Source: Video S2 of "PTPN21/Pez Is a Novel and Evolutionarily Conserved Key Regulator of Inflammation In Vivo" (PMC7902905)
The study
The authors use living Drosophila embryos to ask whether the protein tyrosine phosphatase Pez has a role in macrophage behaviour, both in undisturbed embryos and after laser wounding. They compare control embryos with Pez mutants.

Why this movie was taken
It is part of the description of macrophages in embryos that have not been wounded, at stage 15, after the cells have finished their developmental dispersal. Top panel: control. Bottom panel: Pez CB, a mutant carrying an insertion in the Pez gene. Macrophages are labelled with cytosolic GFP, shown with the Fire colour table: colour represents GFP intensity, from dark blue/purple (low) through red and orange to yellow/white (high), and is used to cope with the saturating signal in the cell body. Fluorescence-negative areas inside cell bodies are scored by the authors as vacuoles; macrophages at this age engulf apoptotic corpses. Spinning disc confocal imaging, one image every 30 s; the printed clock (min:s) runs from 00:00 to 20:00. Scale bar 20 µm.

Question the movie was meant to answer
What do the shape, contents and movement of macrophages look like in each genotype without a wound?

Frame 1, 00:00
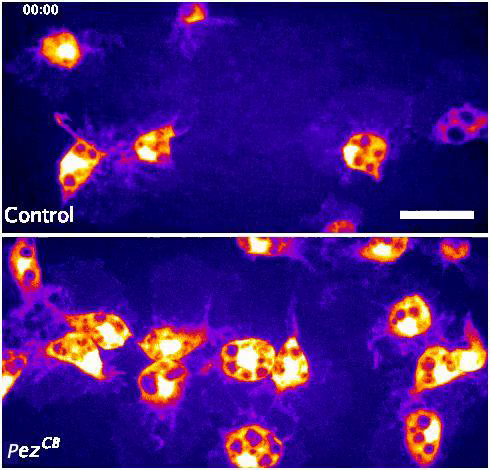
Drosophila embryonic macrophages (haemocytes) crawl beneath the epidermis on broad, thin actin-rich lamellae, clear apoptotic corpses and respond to wounds. In earlier work, colliding haemocytes pulled back from one another (contact inhibition of locomotion), which helps space them evenly once dispersal ends. Pez is a tyrosine phosphatase with a FERM domain, a module that often links proteins to the membrane and cortex. The comparison asks whether losing normal Pez function alters shape, corpse load or wandering before any wound adds a directional cue.

In both genotypes the macrophages are already spread and loaded. Cytosolic GFP is intense in the thick cell bodies and faint in the frilly lamellae and spikes, where little cytoplasm lies between the membranes. The round GFP-free vacuoles are probably phagosomes holding engulfed corpses; the brightest patch in each body may be the nucleus plus the deepest cytoplasm.

Control cells are mostly separate, although two neighbours have overlapping or touching lamellae between their bodies. Pez CB cells are more numerous here, several bodies abut in pairs, and many carry multiple vacuoles, some large. Control cells also contain vacuoles, so corpse uptake is not unique to the mutant. One field per genotype cannot establish a difference in density or load, and one time point says nothing about motility.

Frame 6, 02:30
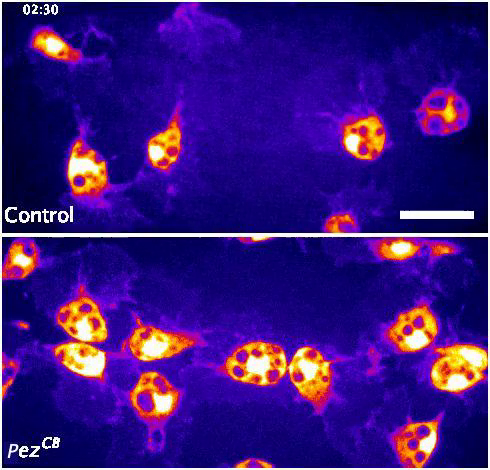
Macrophages of both genotypes are breaking contacts and rebuilding protrusions, while most bodies shift only a few micrometres. Between the two neighbouring control cells, the shared lamellar region first holds a dense strand, then collapses, leaving one thin curved process. Both cells now have protrusions elsewhere, much as in contact inhibition of locomotion, where an actin fibre links the touching lamellae before they recoil and the cells repolarise (PMC4398973). Their bodies have barely moved apart, so the response is so far mostly in the lamellae.

Pez CB cells can also let go. The stacked pair opens a clear gap, the leftmost pair now nearly separates as its upper member extends a broad lamella away, and the central pair presses closer before parting to a narrow contact. The pair at the far side still overlaps, so abutting bodies are not fixed adhesions. One heavily vacuolated mutant cell at the field edge crawls about 9 µm, almost out of view, so a visible load does not prevent fast movement.

Vacuoles persist as the cells deform, as expected of slowly processed phagosomes. A small GFP-rimmed ring on one mutant protrusion may be a phagocytic cup or just looped membrane.

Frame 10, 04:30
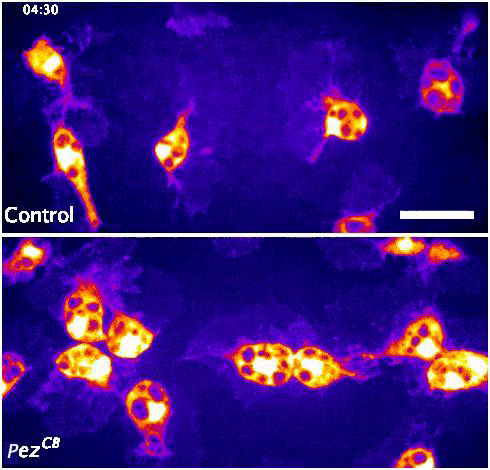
Macrophages of both genotypes are trading old contacts for new ones, and several bodies now follow. In the control, the cell that was peeling off its neighbour loses that last process, and within a minute its upper protrusion meets one from the cell above. Its body then edges towards this partner while the opposite end draws out into a long cytoplasm-filled process. That process may be an anchored tail, or an escape arm if the contact is repolarising the cell. A more distant control macrophage crawls about 7 µm in the two minutes.

Pez CB macrophages are also mobile: the spindle-shaped cell retracts its pointed process and crawls a similar distance into the left pair, forming a trio. The central pair gaps slightly at 03:00, then closes again, and its right member loses its tail and links by thin processes to the next cell. Vacuole-laden cells can therefore move. The ring on the mutant protrusion persists and smaller rings gather around it by 04:30, favouring forming or young phagosomes over a passing membrane loop.

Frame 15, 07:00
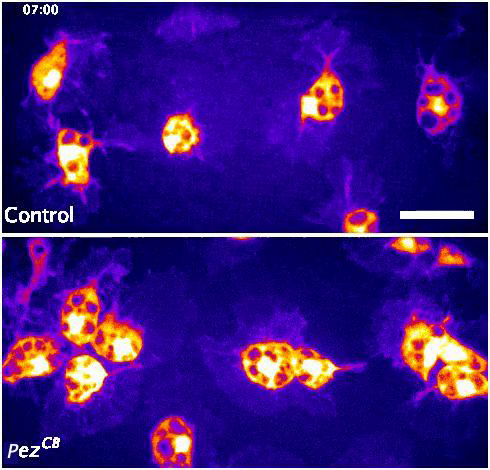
Control macrophages now complete an approach, touch and withdrawal. The upper cell of the newly formed pair crawls about 6 µm until the bodies nearly meet, then draws back and spreads a lamella on its far side, leaving a gap between the bodies by 07:00 that only thin processes still reach across. This fits contact inhibition of locomotion. Its partner reels in its long process over about a minute while its body stays nearly in place, favouring a retracting tail over an escape arm, and then extends a thin process sideways.

Pez CB macrophages likewise break and make contacts. The trio's lower member separates and sends a process outward, while the upper two stay pressed together and another cell crawls in from the side. The central pair also remains joined, but its link to the next cell breaks. On that far side a third body joins the overlapping pair. One cell with large vacuoles travels about 11 µm, about 4 µm/min, toward its ring-bearing protrusion, so a visible corpse load need not immobilise it. That protrusion shortens, bringing a cluster of four or five rings against the body by 05:30 before this end leaves view. This resembles phagocytic protrusions that draw debris in (PMC7262594), although closure of the rings is not resolved.

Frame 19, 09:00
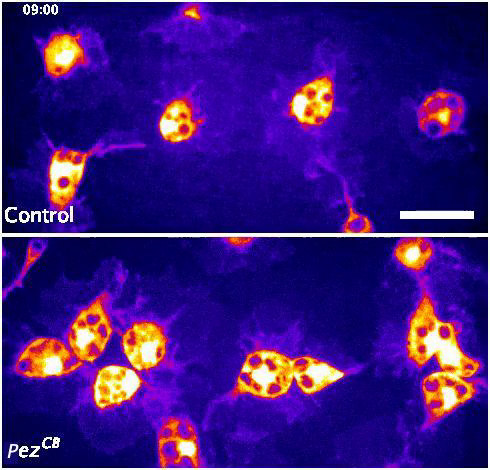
Macrophages of both genotypes are again turning a finished contact into movement. The last thin process between the two control neighbours is gone by 08:00, and they crawl 5–6 µm in opposite directions, the upper one spreading its lamella on the side it moves toward, so they are now more evenly spaced, as contact inhibition would predict. The lower cell's sideways process lengthens to about 20 µm and appears to touch the next macrophage's body at 08:30, then ends short of it as a narrow strand of about 15 µm. It was probably a probing arm that retracts after contact.

In Pez CB, the upper two cells that had stayed pressed together thin to a narrow contact at 08:00 and are several micrometres apart by 09:00, so that contact was slow but reversible. Release does not disperse the group: the lower cell crawls about 9 µm to touch one of them, while the leftmost meets the other through a tapered process. The central pair narrows to a small contact, and in the far trio the lower body pulls clear while the other two remain overlapped. Vacuoles persist in cells that keep moving.

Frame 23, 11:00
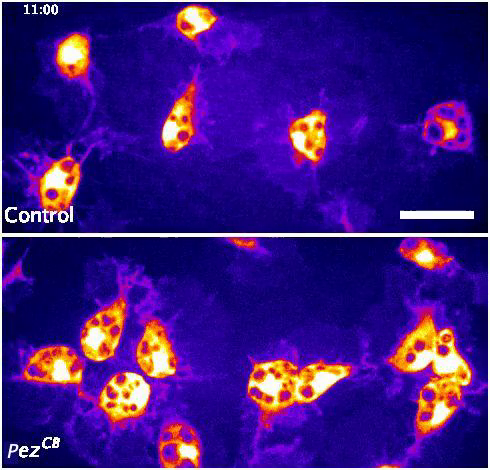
Macrophages of both genotypes keep sampling neighbours through thin protrusions before their bodies follow. A control cell crawls about 9 µm toward a neighbour whose long process meets it by 09:30. By 10:30 it tapers into that strand, as if under tension. By 11:00 the link is lost and its leading end is rounded, suggesting a quick release. Another control cell elongates toward the macrophage above and a thin strand joins the two at 10:00; by 11:00 the upper lamella has shifted aside. The two cells that had moved apart extend new processes toward each other, so their spacing is not fixed. The lower cell's sideways arm shortens to about 10 µm by 09:30, then spreads a faint fan at its tip, so retraction has given way to renewed probing.

In Pez CB, the foursome loosens until narrow gaps separate all four bodies. From 10:00 one of the upper two carries a ladder of small GFP-rimmed rings on its pointed process, where it meets the other's lamella. They resemble the earlier ring-bearing protrusion and may be forming phagosomes or folded membrane. The far trio closes up, and its outer member gains a second ring beside a vacuole at its tip. The central pair broadens its contact, and its thin link to the trio forms by 09:30 and is lost by 11:00. Mutant cells therefore do release contacts, but body-to-body contact returns repeatedly in this field.

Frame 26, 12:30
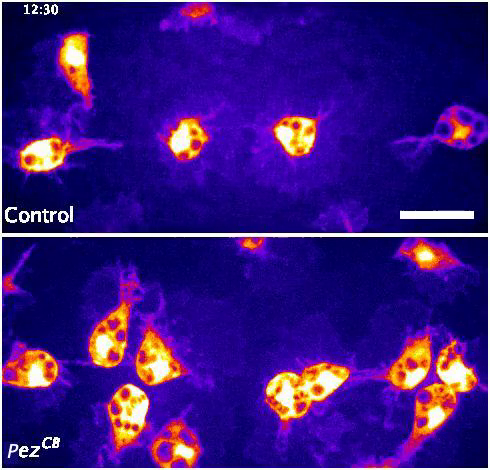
Macrophages of both genotypes now reel in strained or probing processes and move away from some partners while approaching others. The control cell that had stretched toward the macrophage above swings its tapered end aside, pulls it in, rounds up and crawls about 4 µm the other way, as the upper cell leaves the focal plane or field. A strand had joined them at 10:00, so this fits contact inhibition. It brings the cell closer to its lateral neighbour. The lower of the two earlier neighbours crawls about 9 µm toward its old partner as their processes meet; its sideways arm keeps a fan at its tip until 12:00, then narrows to a straight strand about 14 µm long, so it is being reshaped rather than withdrawn.

In Pez CB, the foursome now partly disperses: the leftmost cell moves about 6 µm outward, trailing a thin process, and the lower one about 5 µm, while the upper two stay close and the ring-bearing process persists. In the far trio, the overlapping upper bodies finally part, though the lower one still touches the group; the outer member's tip vacuoles line up and sink toward its body. The central pair stays joined and regains its thin link toward that trio. Mutant contacts thus seem variable in duration rather than permanent.

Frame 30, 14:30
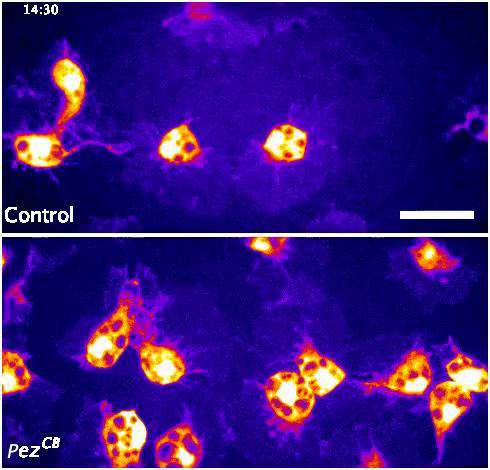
Macrophages of both genotypes are renewing contacts, and protrusions again lead the bodies. The upper of the two neighbouring control cells crawls about 6 µm toward its old partner, and its cytoplasm-rich process reaches the partner's body by about 14:00. The partner barely moves; its sideways arm lengthens to nearly 20 µm, and by 14:30 it bends and swells at the tip, as if slack. Another control cell draws away at the field edge, while the two central cells shift only about 3 µm behind broad lamellae.

In Pez CB, the leftmost cell keeps dispersing and loses its thin process. The lower cell crawls about 6 µm further, touches the large-vacuole macrophage at 13:30 and is clear of it by 14:00, so mutant contacts can also be brief. The upper pair stay apart at their bodies, but their lamellae converge around the ring-bearing process as the other member reels in its pointed end and rounds up. Its rings stay stacked until about 14:00, then blur into a thicker tangle; cytosolic GFP cannot tell whether they are enclosed vacuoles or membrane folds. The far trio's lower cell shortens its tail and presses closer to the outer member, whose tip vacuoles have merged into its body. The central pair stays joined, and vacuoles persist throughout.

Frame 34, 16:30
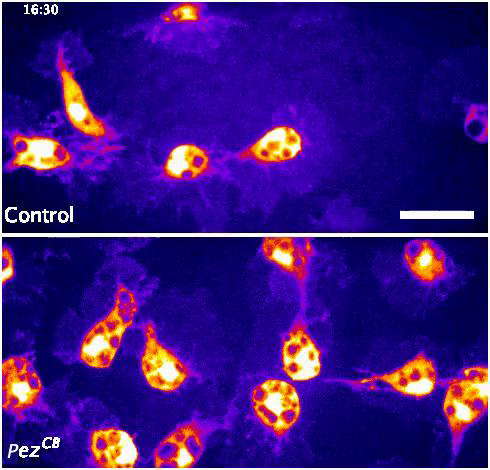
Macrophages of both genotypes are resolving long contacts, again with lamellae leading. In the control, the upper of the two neighbours frees its process from its partner's body by about 15:30, then elongates and crawls about 8 µm past it, drawing out a tapered rear. The partner stays nearly in place while its sideways arm widens into a fan beneath the newcomer. The fan contains thin-rimmed loops like those on the mutant protrusions, so such loops are not specific to Pez CB. One central control cell tapers into a strand toward its neighbour.

In Pez CB, the central pair parts by 16:00, leaving a gap of just over 1 µm and weakening any idea of a permanent adhesion. Its upper member meets a macrophage above through a thin process by 15:30 and shifts about 7 µm toward it, perhaps helped by tension in that link. In the upper pair, cytoplasm fills the ring-bearing process, and from 15:30 the rings lie inside it as a row of vacuoles. This sequence favours new uptake at the protrusion, although the rings could have been enclosed earlier. The other cell regains a pointed process. In the far trio, the lower cell presses further onto the outer one.

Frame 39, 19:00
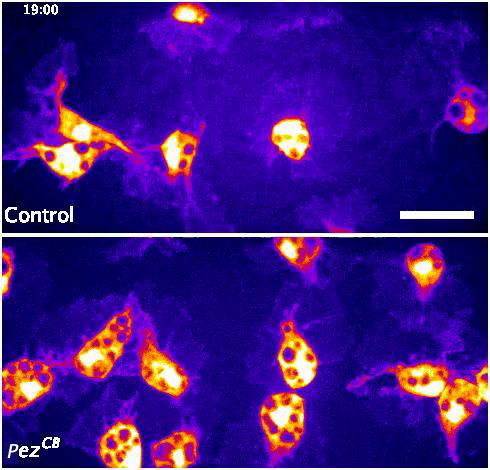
Macrophages of both genotypes are cycling through contact and release, and control cells now show prolonged body-to-body contact too. The upper of the two control neighbours turns back over its partner while its rear thins to an anchored tail. The partner shifts about 7 µm into the space its ribbed arm had explored, and cytoplasm follows the arm. Their bodies meet by about 17:30 and are still pressed together at 19:00, so abutting bodies are not specific to the mutant. The central control pair loses its strand by about 18:00; one member rounds up within a minute, suggesting released tension and retraction, while the other sends a process toward the newly joined cells.

In Pez CB, the central pair touches again at 18:00 as the link to the macrophage above thins, but a gap of about 1 µm reopens by 18:30 and the link is then lost. In its upper member, a vacuole at the body's edge slides out into the tapering link by 19:00, so a phagosome can also move outward. The far trio's left member loses its link to that pair and closes onto its lower neighbour. The leftmost cell reconnects by a process, and the upper cell's vacuole-bearing tip merges into its body, so phagosomes shift as the cytoplasm rearranges.

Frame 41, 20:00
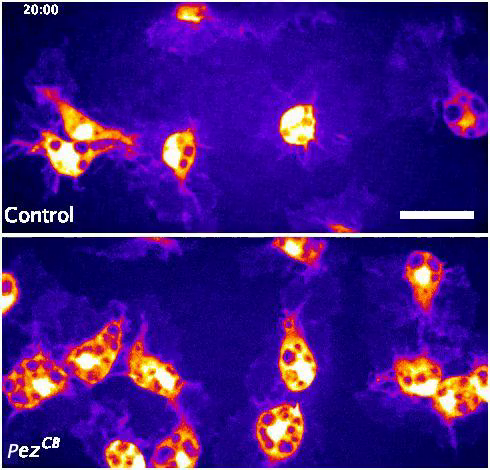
Macrophages of both genotypes end the movie still trading contacts. In the control, the joined pair stays pressed together as the upper cell's anchored tail shortens and swings round. The nearest central cell withdraws the thin process that had reached toward them, while the other central cell crawls about 4 µm and keeps its fringe of short protrusions.

In Pez CB, the narrow gap in the central pair widens to about 4 µm by 19:30; the small spike on the lower cell appears only at 20:00, so it is probably a new protrusion rather than a remnant of the contact. The upper member keeps a vacuole in its tapered tip, and another in its body fades while its neighbours stay dark, probably by shifting out of the plane. Elsewhere, the leftmost cell and its neighbour close in along their linking process until their bodies almost touch, and another member joins the cell below through a new narrow bridge. The far trio tightens as two members reel in long processes, probably by actomyosin contraction.

Vacuole-rich mutant cells therefore remain motile and able to release contacts. Their load and frequent abutment look greater here, but crowding may contribute, and one field cannot assign either to Pez.

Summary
Stage 15 macrophages crawl beneath the epidermis on thin lamellae, sense neighbours by touch, and store what are probably engulfed corpses in vacuoles. At 00:00 both genotypes are already spread and vacuolated. Throughout, protrusions meet first and the bodies follow, often by several micrometres.

Two side-by-side control cells break a shared lamellar contact by 02:30. One of them then meets a different cell above; these two separate around 07:00, move apart by 09:00, and press together from about 17:30 to 20:00. Another control cell is joined to a macrophage above at 10:00 and backs away by 12:30. Much of this resembles contact inhibition of locomotion, but the final contact shows that touching does not always cause prompt separation.

Pez CB macrophages also cycle through contact. The left group gathers by 07:00 and disperses from 11:00 to 14:30, with one brief touch at 13:30, and some members are closing in again by 20:00. The central pair stays in almost continuous contact until about 15:30, parts by 16:00, touches again at 18:00, and is about 4 µm apart by 19:30. Vacuoles persist in moving cells, consistent with slow phagosome processing. Taut strands and shortening tails probably reflect actomyosin pulling, although only cytosolic GFP is shown.

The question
The movie answers this partly. It clearly describes both genotypes: macrophages have compact bodies, broad lamellae and changing processes, contain vacuoles, and wander without a shared direction. Pez CB bodies generally look fuller and more vacuolated, often with many vacuoles against a few in most controls (00:00, 11:00, 20:00). One control cell is also heavily vacuolated, and control macrophages in the same study's dispersal and wound movies look at least as vacuolated as mutant ones, so the contents overlap. Mutant cells are not immobile: one crawls about 9 µm by 02:30, another about 11 µm between 04:30 and 07:00, and the central pair shifts and separates by 16:00. Control cells cover similar distances, up to about 9 µm in 2 min. In other Drosophila mutants whose macrophages are overloaded with corpses, vacuole load did not correlate with speed (PMC7428013). The movie does not establish a difference in speed, persistence, cell density or vacuole number, because it shows one crowded mutant field against one sparse control field.

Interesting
1. Body contact is more frequent in Pez CB, and the central pair holds it for most of the movie (00:00–15:30, with a slight gap at 03:00). Loss of Pez might slow contact release, but crowding could explain this; confidence is low. Contact durations could be compared at matched densities, with macrophage-specific Pez rescue.

2. Strands join touching control cells before release (00:30–02:00 and 10:30), and one cell rounds within 30 s of losing its link (11:00). In dispersing haemocytes an actin fibre links colliding lamellae and stores tension (PMC4398973). I am confident of the strands, less so of their content. F-actin and microtubule markers, plus laser cutting and recoil measurements, would test this.

3. GFP-rimmed rings on Pez CB protrusions end against or inside the cell body in three cells (00:30–05:30, 09:00–13:30, 10:00–19:00), as if debris were taken up at the tip and drawn in, much like the filopodial phagocytosis described in wild-type embryos (PMC7262594). A control fan also carries similar loops (15:30–16:00), but these were not seen to enter the cell. In another mutant cell a vacuole instead slides outward into a tapering process (18:30–20:00), so a tip vacuole alone does not prove uptake. Confidence is good for the movements, moderate for uptake. Imaging a membrane marker, a phagosome maturation marker and labelled corpses in both genotypes would separate these.

